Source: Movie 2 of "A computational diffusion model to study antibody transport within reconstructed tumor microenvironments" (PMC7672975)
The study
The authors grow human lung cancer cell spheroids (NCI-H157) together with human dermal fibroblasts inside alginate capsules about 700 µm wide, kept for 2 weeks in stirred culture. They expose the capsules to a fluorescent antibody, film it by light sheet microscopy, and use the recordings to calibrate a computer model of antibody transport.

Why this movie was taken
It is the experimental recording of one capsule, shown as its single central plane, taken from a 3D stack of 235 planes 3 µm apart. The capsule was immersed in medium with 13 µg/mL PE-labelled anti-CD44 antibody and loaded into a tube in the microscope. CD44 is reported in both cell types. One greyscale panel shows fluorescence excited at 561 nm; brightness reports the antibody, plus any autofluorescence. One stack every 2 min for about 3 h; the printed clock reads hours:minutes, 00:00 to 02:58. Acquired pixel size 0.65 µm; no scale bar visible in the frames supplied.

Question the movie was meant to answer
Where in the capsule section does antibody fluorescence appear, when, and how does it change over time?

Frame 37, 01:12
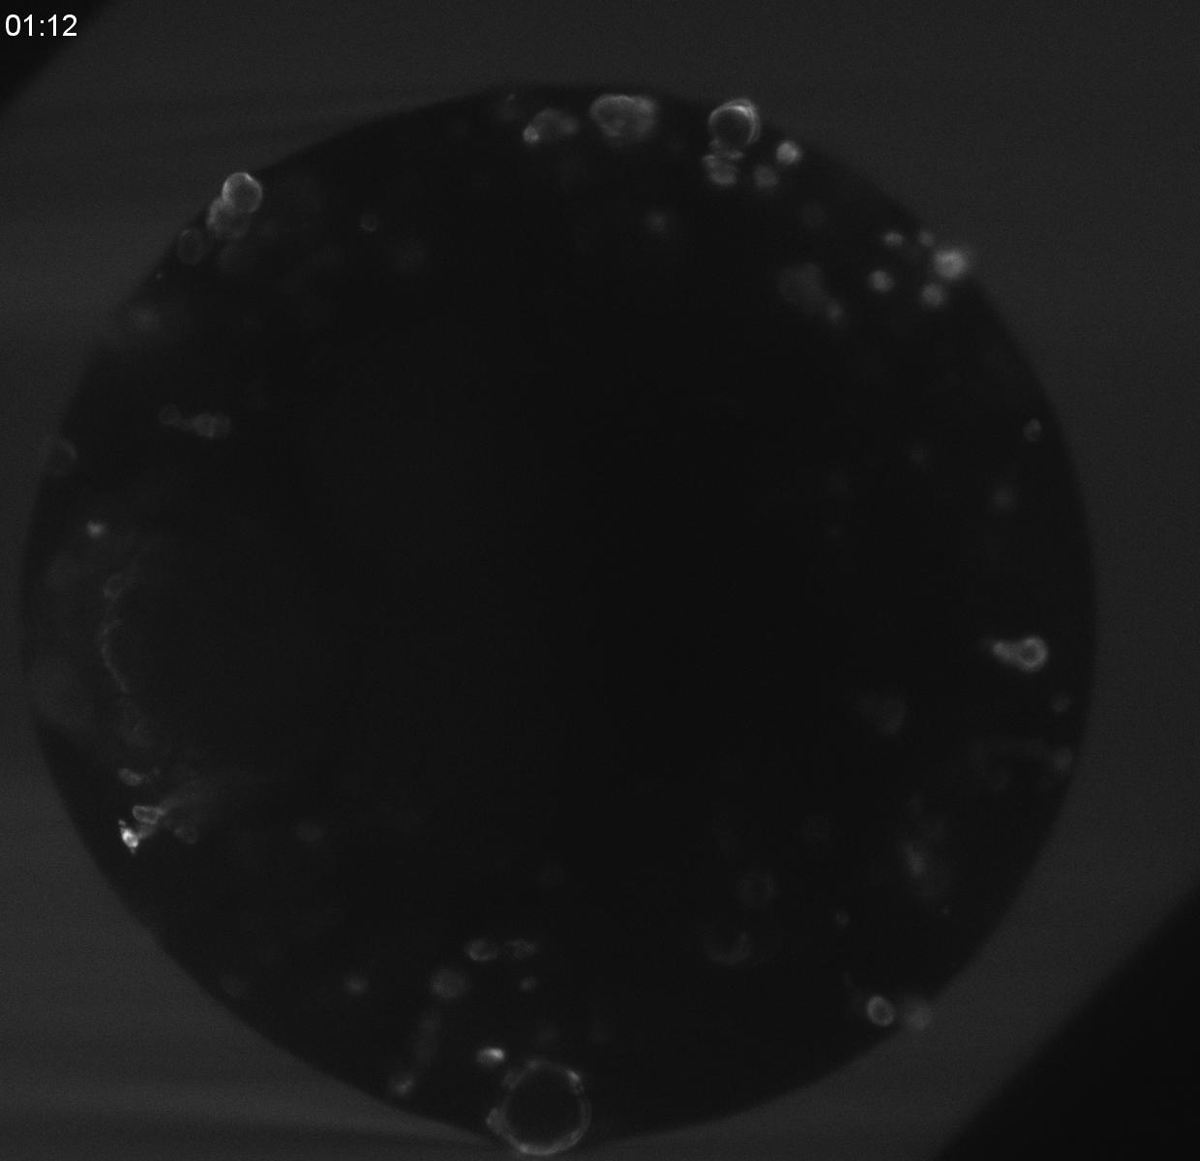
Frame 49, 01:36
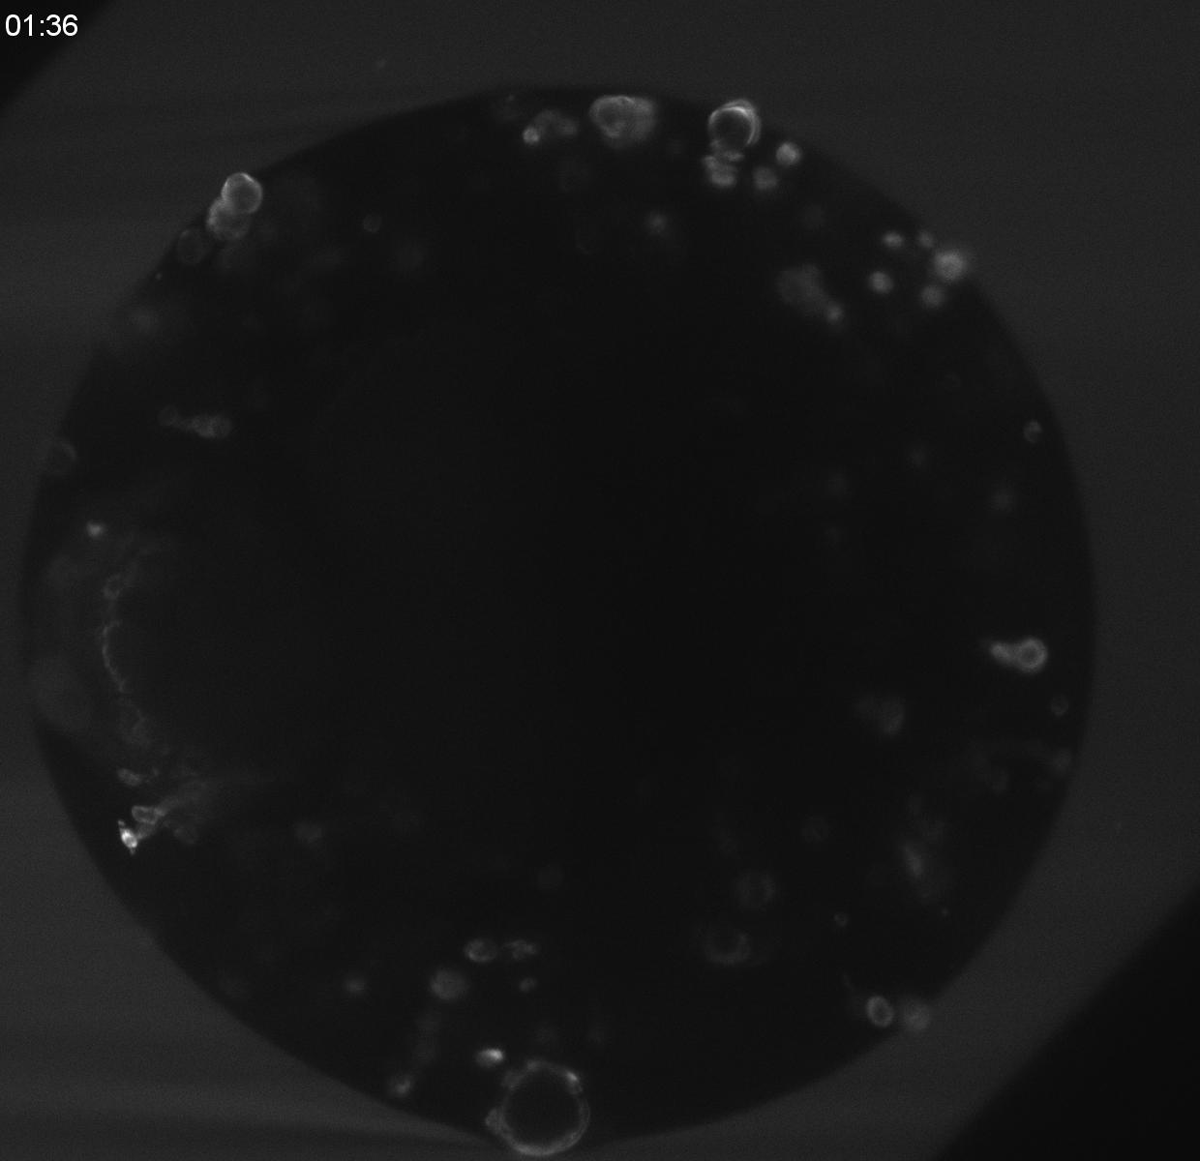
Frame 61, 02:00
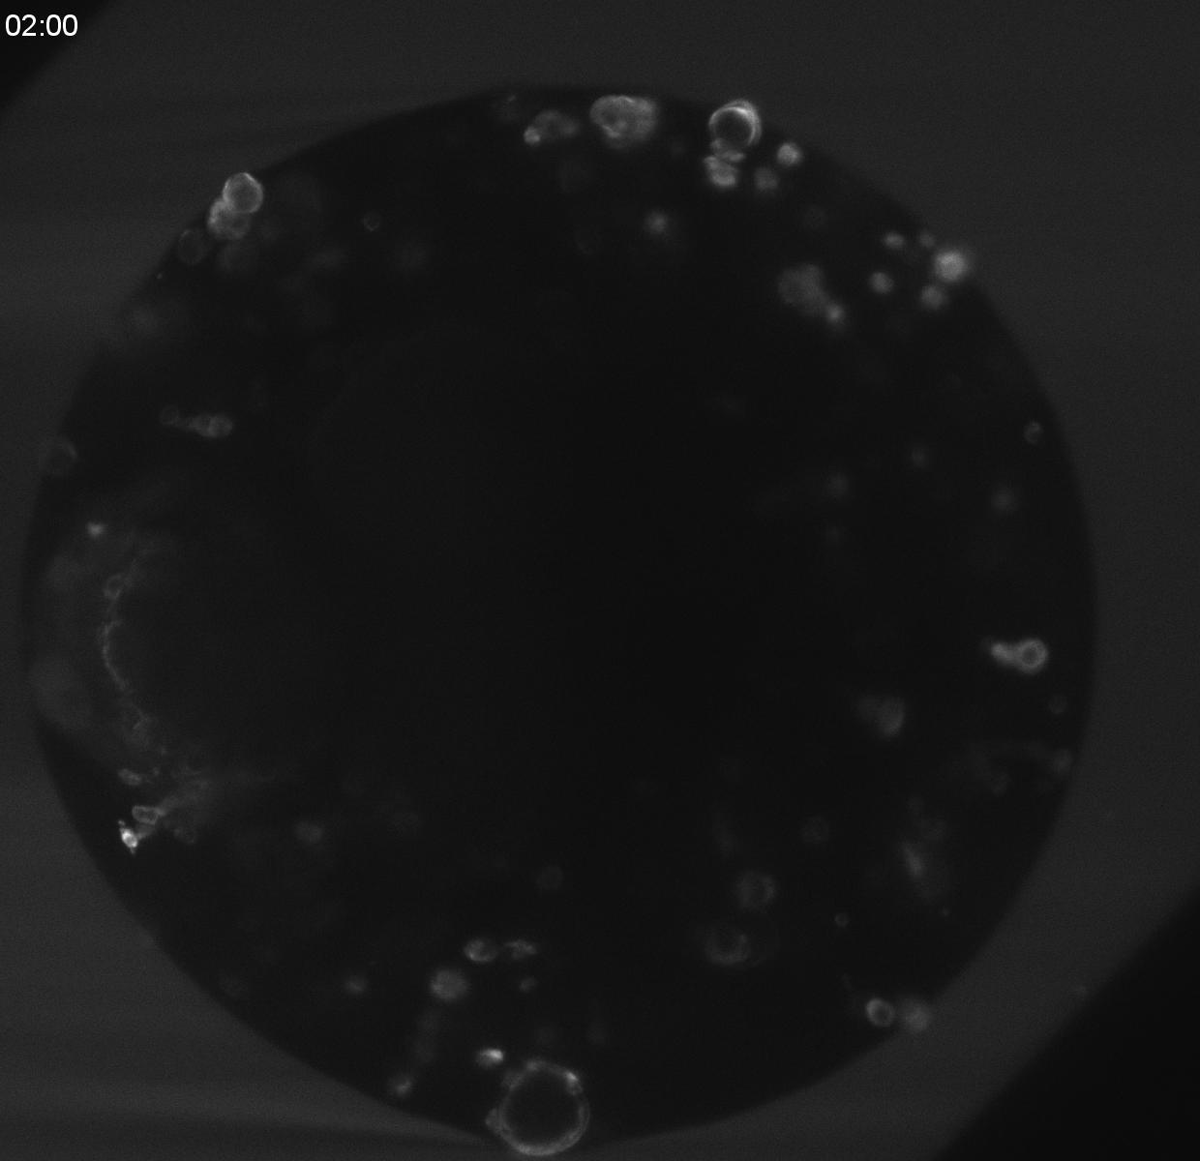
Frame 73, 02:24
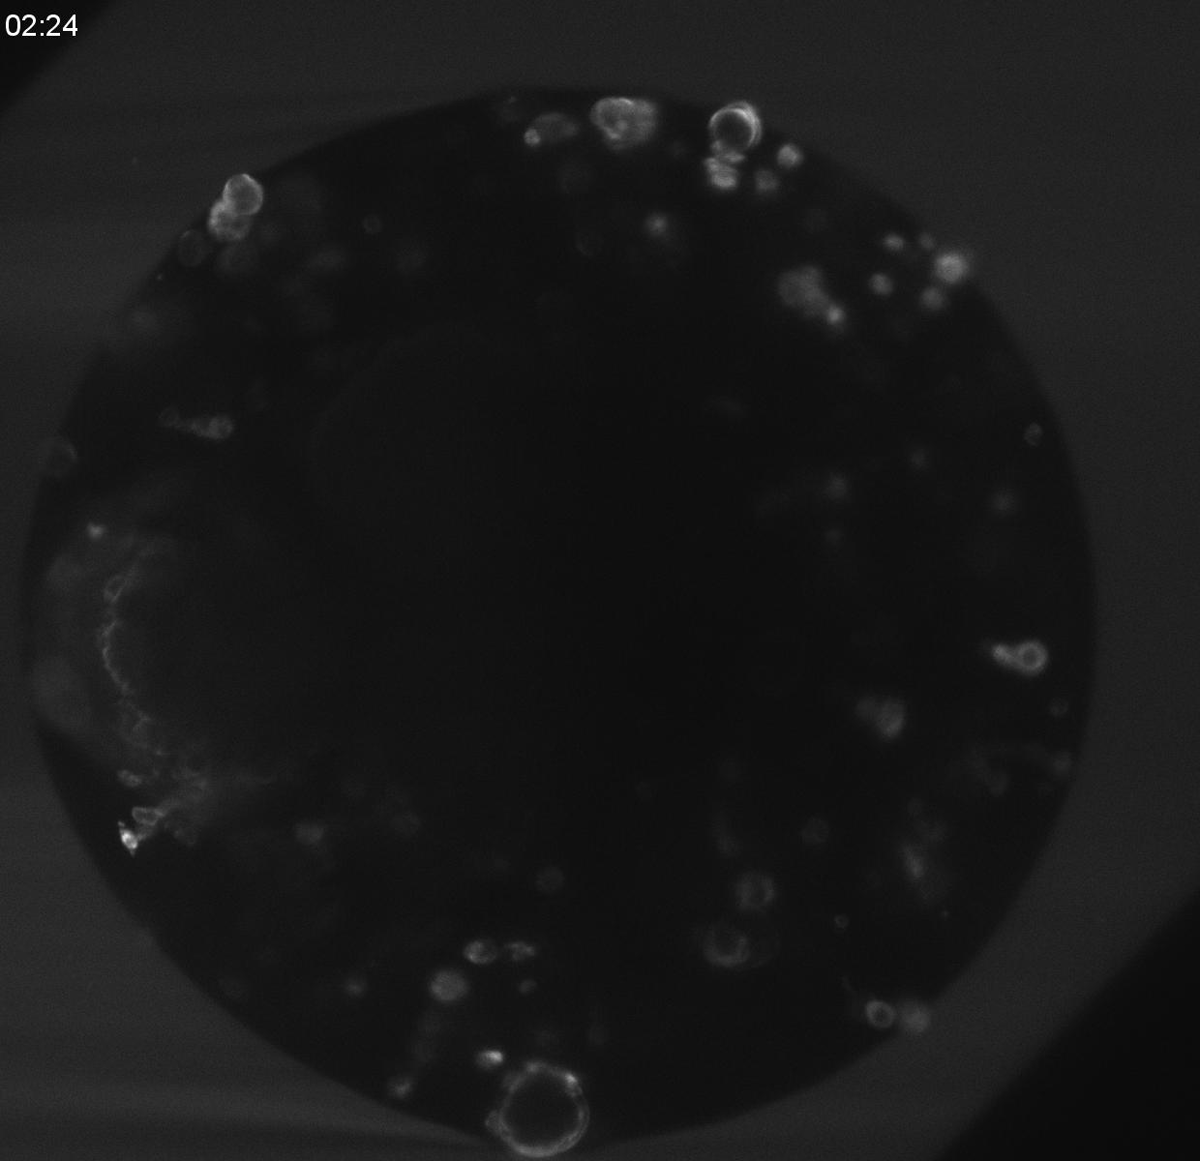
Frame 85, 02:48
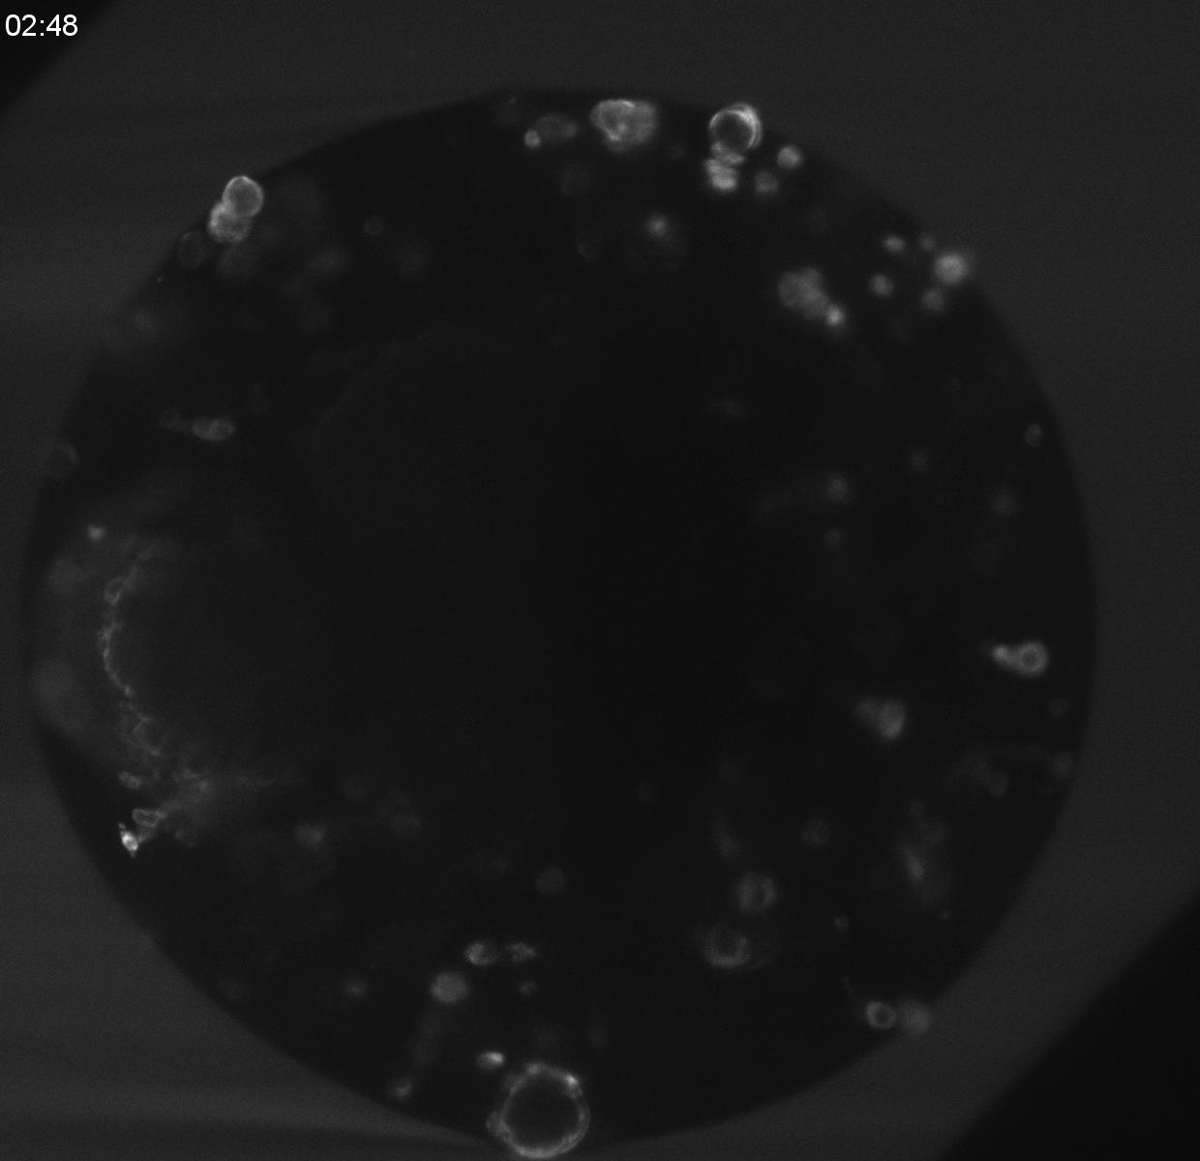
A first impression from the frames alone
A flank layer outshines the bath and ends at a sharp margin: possibly a cell mass reaching the capsule surface. Here alone, a diffuse layer fills from strand to edge and eventually exceeds the medium. Its lower margin is abrupt against dark gel. Unbound antibody without partitioning would not exceed the bath, so something retains it. Besides a fibroblast or matrix coat, the large mass may have grown to or through the alginate edge, exposing cells directly to medium and bypassing the gel. That would make this flank a different boundary condition from the rest of the capsule. Out-of-focus label adds uncertainty.

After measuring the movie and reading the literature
Blurred tumour rim at capsule edge labels slowly
In one capsule, a glowing layer beside a large tumour cell mass looks like antibody held on the mass's surface and neighbouring cells, largely out of focus; it fills slowly from the outside, giving no sign that the cells lie bare in the medium.

No focal stack or gel stain is available, so whether alginate covers the mass, and in which plane the layer lies, cannot be tested here. Everything below concerns one capsule.

On its left flank, a diffuse layer between a bright strand and the capsule edge doubles from 18 to 35 grey levels while cell-free gel below stays at 22. The first reader was right that it passes the medium: by the end 90% of its pixels exceed the medium in their own rows, against 5.5% around frame 37. The excess is small, about 16% in mid-layer and 43-56% in two blobs; the outermost strip does not cross. The flank also faces a dim stripe of medium, and only 17% of pixels beat the brighter medium. The lower margin is stationary and 12-18 um wide.

Antibody is therefore retained there; what holds it is inferred. The projection of the same capsule shows a textured cell cluster at the lower blob and a coat band whose border matches the margin on 4 of 4 cuts. Blurred, it predicts flank brightness at r=0.64, which 0 of 69 rotated or mirrored copies reach. Out-of-focus coat and clusters thus explain the blobs and margin. They do not explain detail in the middle of the layer, where the correlation is nil; an in-plane coat of cells or matrix may contribute.

The mass lies near the wall. Before labelling, the outline stands 7-10 um proud beside it, one blob meets the edge without a visible gap, and at 170-185 degrees no separate dark minimum is measurable. The authors also draw the spheroid at the boundary. These allow thin gel or contact. Against bare cells, labelling starts slowly and travels inward: half-rise 44-80 min across the layer and 100 min at the strand, and 17 of 17 rows have label starting inside the edge. This timing is not decisive. Among 11 other clusters near the edge, 7 reach half in 22-44 min but 4 take 66-80 min, like the layer; large binding sinks may simply be slow. A bright-field thumbnail shows gel around a mass, but may be another capsule or view.

The source paper prints the layer in Fig. 1, thresholds it in Fig. S2A and replaces it by a manually placed disc, without discussing it. Retention at spheroid surfaces and spheroids pressing on alginate are known. What remains is a caution for this dataset: a single-plane threshold may count out-of-focus label as cells, and the gel on this flank may be thinner than the circular model assumes.

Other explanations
1. In-plane coat of fibroblasts or matrix holding antibody (about 25% as the main source). For: mid-layer is not explained by the projection. Against: no resolved texture. No marker available.
2. Mass breaches the alginate and meets medium directly (about 7%). For: bulge; lower blob reaches the edge with no measurable dark gap, and at 170-185 degrees the radial profiles have no separate dark minimum inside the fitted edge; labelled pixels in the projection start only 3-4 px inside the edge at y660-680. Against: rise is only 1-3.4 grey levels at 20 min and half-rise is 44-80 min in the layer, ordered outside to inside, 100 min at the strand; 17 of 17 rows have their first labelled projection pixel inside the edge. Weak point: of 11 other edge clusters measured at depth up to 56 um, 7 reach half in 22-44 min but 4 take 66-80 min, like the layer. Slow labelling is therefore not specific evidence for gel cover; a large binding sink would also give it. The ring at the bottom also labels outside first (60 against 92 min).
3. Mass pressing on a thin, intact gel skin: compatible with the best explanation (about 50%), untested.
4. Illumination or stripes alone: about 3%; gel in view stays flat while the layer doubles, but stripes lower the local bath.
5. Drift, bleaching: rejected as cause (edge moves 1-5 px in rows with valid tracking; bath stable).

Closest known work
Nearest: PMC7672975, the source (opened): same layer pictured and thresholded, spheroid placed at the edge; left over here are the level against the bath, the outside-in timing, the outline bulge and the out-of-focus warning. PMC5643388 (opened): review of antibody binding-site barrier and layer-by-layer filling of spheroids; same principle, no capsule. PMC10869726 (opened): spheroids pressed on alginate shells become wrapped by fibroblasts and dilate the shell; hollow shells, other cells, no antibody. PMC5496969 and PMC1972378 seen only as search openings. Three searches for cells breaching alginate found nothing closer; this is not proof of absence.

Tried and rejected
Sharp margin as light-sheet shadow: rejected, it is oblique to the horizontal stripes and follows the projected coat. Free antibody in gel: rejected, neighbouring cell-free gel changes by -0.2 to +1.7 grey levels. My first draft said the excess over bath sits mainly in the blobs; the pixel count overturned this (91% without blobs). My first null of seven shifted copies was thin and nearly failed at 30-px blur, so I ran 69 rotated or mirrored copies. My claim of a persisting dark strip at y540-640 is narrowed: its minimum lies within a few pixels of the edge and is shallow (22-28 grey levels). Edge tracking jumped to other structures at row 610 from the third time point and at row 420 in the last; those values were discarded. Ellipse residuals at 153, 264, 297 and 315 degrees were treated as detection errors. A circle fit including the flank gave a smaller bulge.

